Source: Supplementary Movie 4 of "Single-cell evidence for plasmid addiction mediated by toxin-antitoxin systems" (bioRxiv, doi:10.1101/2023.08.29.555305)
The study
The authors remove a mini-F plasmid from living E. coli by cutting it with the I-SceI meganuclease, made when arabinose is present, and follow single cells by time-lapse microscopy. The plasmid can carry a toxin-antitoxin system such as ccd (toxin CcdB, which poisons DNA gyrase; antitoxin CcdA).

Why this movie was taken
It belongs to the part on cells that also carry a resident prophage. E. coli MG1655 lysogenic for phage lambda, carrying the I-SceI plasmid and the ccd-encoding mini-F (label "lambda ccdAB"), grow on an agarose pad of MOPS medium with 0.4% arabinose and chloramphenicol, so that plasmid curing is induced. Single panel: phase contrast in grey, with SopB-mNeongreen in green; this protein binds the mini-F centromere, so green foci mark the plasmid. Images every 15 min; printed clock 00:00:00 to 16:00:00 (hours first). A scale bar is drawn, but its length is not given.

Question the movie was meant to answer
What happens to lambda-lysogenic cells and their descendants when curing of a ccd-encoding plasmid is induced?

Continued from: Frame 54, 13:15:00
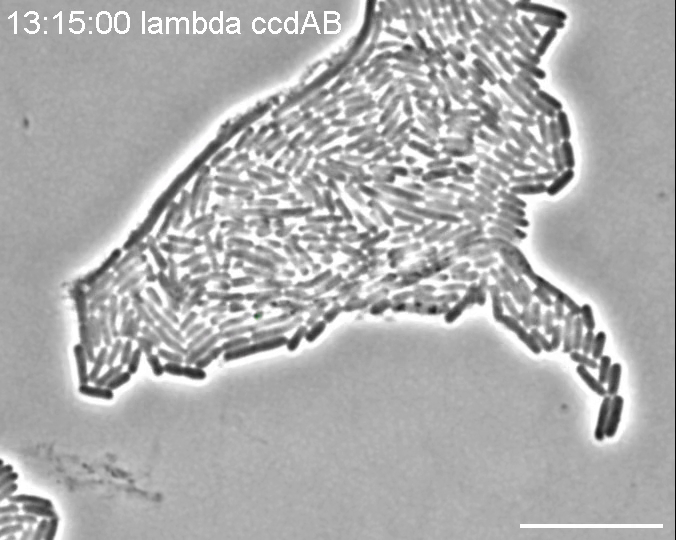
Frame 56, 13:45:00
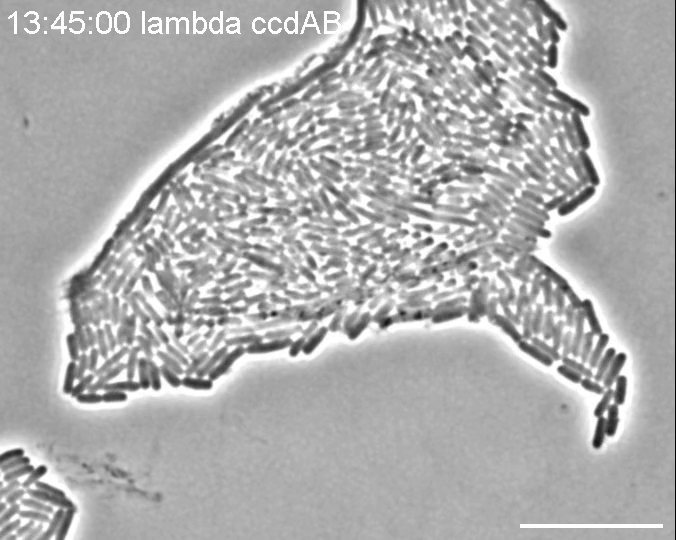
The surviving lysogens go through another round of growth and division, with no clear lysis, as expected if CI repression holds in any retained prophage. At the tip of the former filament's arm, both rods divide by 13:30 and their daughters splay apart by 13:45. Behind them, short rods pack side by side and widen the arm. Growth also closes the cleft at its base, where one or two dark, stubby cells have probably been tipped upright by pressure. The late-dividing cell on the lower edge is replaced by shorter rods, so its division has nearly caught up.

The two halves of the outer-flank filament now have offset, overlapping ends, as expected when separate cells elongate against each other and slide past. Their continued growth shows that they are alive even though they rarely divide.

The granular rod is only pushed and tilted. The lone SopB focus is no longer detected after 13:15, so it may have dispersed, bleached or left the focal plane; no other cell shows a clear focus. The neighbouring colony keeps expanding.

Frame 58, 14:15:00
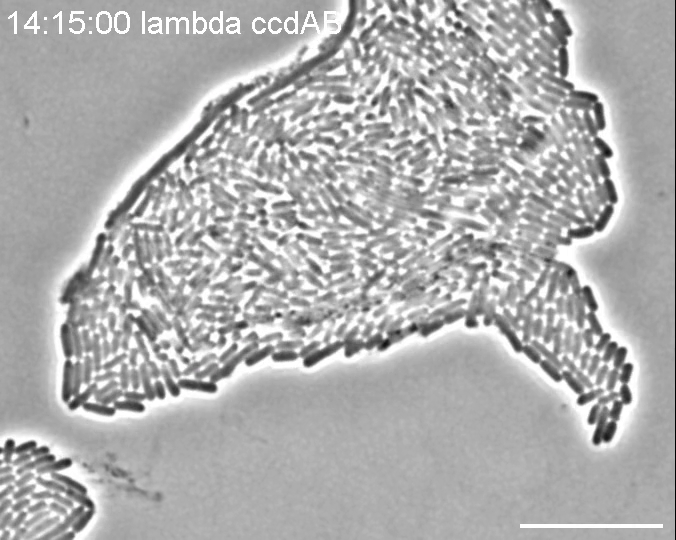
The slowest survivors keep dividing, but at few sites. The overlap between the two halves of the upper lineage's outer-flank filament lengthens through 14:15, as expected when both keep elongating after septation. Another gap opens nearer the lower end by 14:15, separating off a shorter rod. Both remaining halves are still many cell lengths long. Some SulA or incompletely segregated DNA may still be holding back the rest.

Other survivors keep dividing at normal lengths. The long rod at the base of the upper lobe becomes two by 14:00, and the arm's tip gains short rods that pack side by side, widening it more than lengthening it. The upper lobe expands into the cleft. Its dark cluster persists, fitting rods pushed into a second layer.

No lysis is clear and no SopB focus returns. The granular rod stays inert, while the neighbouring colony grows toward the old lysis debris.

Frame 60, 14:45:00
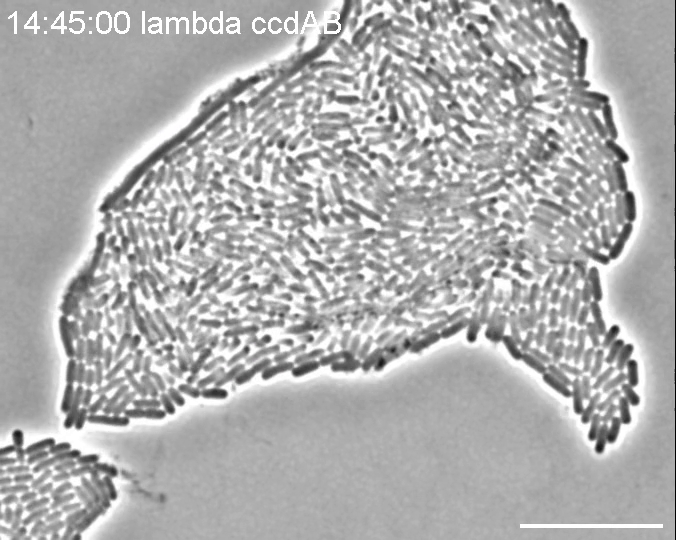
The surviving lysogens keep dividing, and growth is merging their lineages into one sheet. The upper lobe bulges down over the cleft while rods of the former filament's arm stand side by side against it, so by 14:45 only a narrow notch remains. Cells are blurred along this seam, probably because pressure makes some overlap. The dark interior cluster has loosened by 14:45, which suits cells tipped or displaced by crowding rather than dying.

On the outer flank, the separated lower piece of the slow filament has moved clear of the rest, and short rods now reach the edge between them, confirming that break. The remaining pieces are still very long, so septation still lags behind growth there.

A bright gap opens at the arm's base from 14:30. Cell shifting explains it most simply, though a single lysis cannot be excluded. No mass lysis follows and no SopB focus returns. The granular rod stays inert, while the neighbouring colony spreads across much of the old lysis debris, its cells visibly unharmed.

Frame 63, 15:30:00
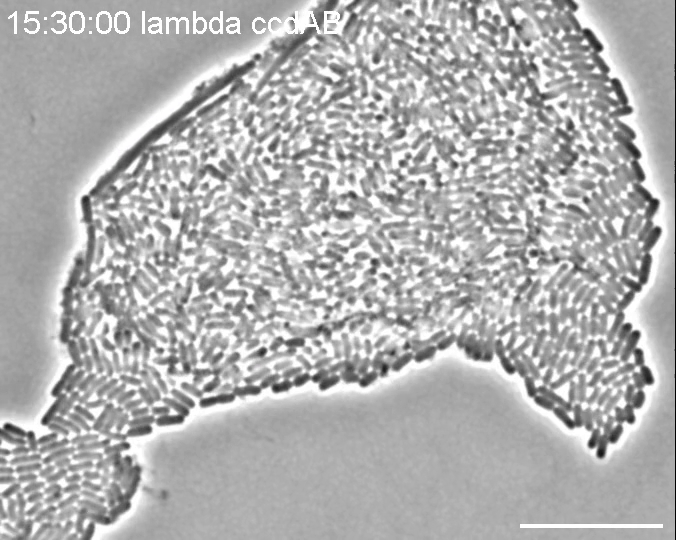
The surviving lysogens are fusing into one sheet that has probably begun to thicken. Growth closes the cleft between the upper lobe and the former filament's arm by 15:15, leaving a shallow dent, and the colony's lower tip meets the neighbouring colony at about the same time. Intact rods fill the bright gap at the arm's base by 15:15, so shifting cells explain it better than lysis.

Crowded interior rods now look shorter and overlapping, and dark irregular contours separate them from orderly flat cells near the edge. This suits a second layer spreading outward: in other E. coli colonies, central pressure eventually lifts cells against the agarose. At the inner bend, several stubby dark cells stand side by side, probably tipped up.

The upper outer-flank filament stays very long; a short rod at its lower end pivots outward, probably freshly separated. No mass lysis or SopB focus appears, consistent with cured cells whose prophage, if retained, stays repressed.

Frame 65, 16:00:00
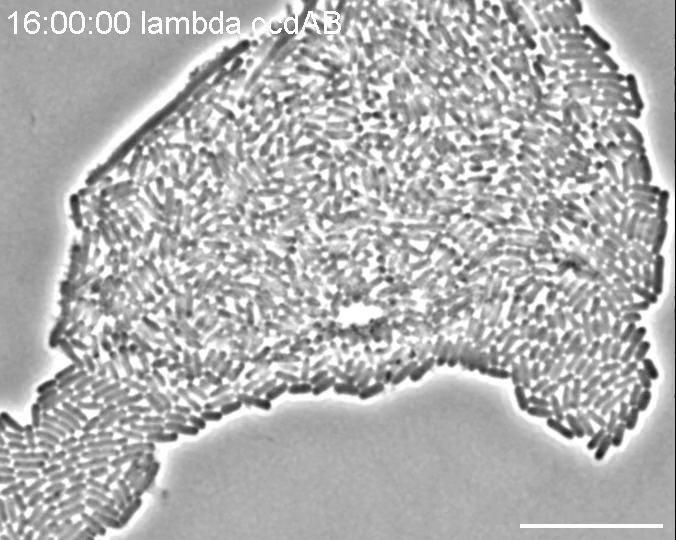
The surviving lysogens finish the movie as a growing, thickening sheet. The dark contour along the right side at 15:30 breaks up by 16:00, and short overlapping rods now lie closer to the edge, as expected if the second layer keeps spreading. The inner bend smooths as rods pack side by side, and the bridge to the neighbouring colony broadens.

A bright, cell-free pocket several cells across opens by 15:45 beside the second layer's lower margin and persists. Cells parting at that margin, or agarose lifting, probably explain it; local lysis cannot be excluded, though no wider lysis follows. The outer-flank filament remains very long, so recovery is still incomplete.

Overall, curing was followed by filamentation, lysis or stalling in many cells, probably through CcdB, SOS and lambda induction. A few lineages recovered and repopulated the field without visible SopB foci. Phage release, and whether survivors kept their prophage, were not shown directly.

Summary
These E. coli lysogens carry a silent lambda prophage and a mini-F plasmid whose CcdA antitoxin restrains CcdB. At 00:00 SopB foci mark plasmid in short, dividing rods. Foci vanish asynchronously and none is clear by 02:00, as expected if I-SceI cuts the plasmid, yet division continues at first. Labile CcdA then probably decays, freeing CcdB to poison gyrase. The resulting DNA breaks would activate RecA, inducing SulA, which blocks division, and CI cleavage, which wakes lambda.

Cells accordingly lyse abruptly from 03:00, while others filament from about 03:15. The left and lowest lineages are gone by 04:15 and 04:45. The middle and right-hand groups lose cells from about 04:30 to 06:15, and some rods stall and turn granular or fade. The upper lineage probably loses outer-flank filaments at 05:15 and 06:00 but keeps dividing. One right-hand filament halts, regrows, resumes division by 08:45 and is largely cut into short rods by 11:00. Survivors then form a merged, probably multilayered sheet by 16:00, with one flank still filamentous.

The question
After curing, descendants of the lysogens take different paths: many lyse within hours, some as short rods and some as filaments; others stall; and a minority recover and repopulate the field without visible plasmid. The movie answers this clearly for cell fate. Foci are present at 00:00 and absent by 02:00; lysis runs mainly from 03:00 to 06:15, with debris plain at 05:15; recovery shows from 08:45 to 16:00. It answers only partly for cause, because phage, SOS and CcdB activity were not imaged here. Companion movies help. Lysogens losing a ccd-free plasmid (Supplementary Movie 3) also lose SopB foci but grow into a dense, layered colony without visible filaments or lysis debris, so curing and arabinose alone do not explain the deaths. Cells losing ccd in another movie of the study (Supplementary Movie 2) form long filaments that carry the sulA reporter signal and persist, beside relatives that resume division. The authors report lysis in 58.0% of lysogens that lost ccd against 0.8% with the empty vector. Together these make lambda induction after ccd loss the best reading. Five founder groups are too few for survival frequencies from this movie alone.

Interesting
1. Lysis order does not follow curing order. The lowest lineage lost its foci first, by 00:30, but the leftmost one began lysing about an hour earlier; the middle and upper lineages, cured at different times, both lose cells around 05:15. Inherited CcdA, DNA damage or CI level may set each cell's fate. Confidence is moderate, given few lineages. Test: track SOS and CI reporters together with SopB in many lineages.

2. A filament that did not lengthen from 06:00 to 07:15 then grew by about four fifths in 90 minutes and divided near one end, then at several sites, yielding many rods. Recovery is certain; DNA repair before lambda commitment is a guess. Test: follow RecA, FtsZ and nucleoids through recovery, then test its progeny for prophage by PCR and induction.

3. One flank of the upper colony stayed filamentous to 16:00 beside rapidly dividing relatives. Its filament broke midway at 10:15 to 10:30, then only near its lower end, so division resumed but at few sites while growth went on. Inherited SulA, persistent damage or a stable division defect could explain this. The delay is clear, its cause unknown. Test: repeat with a sulA deletion and an SOS reporter, and isolate the filament's progeny for sequencing.

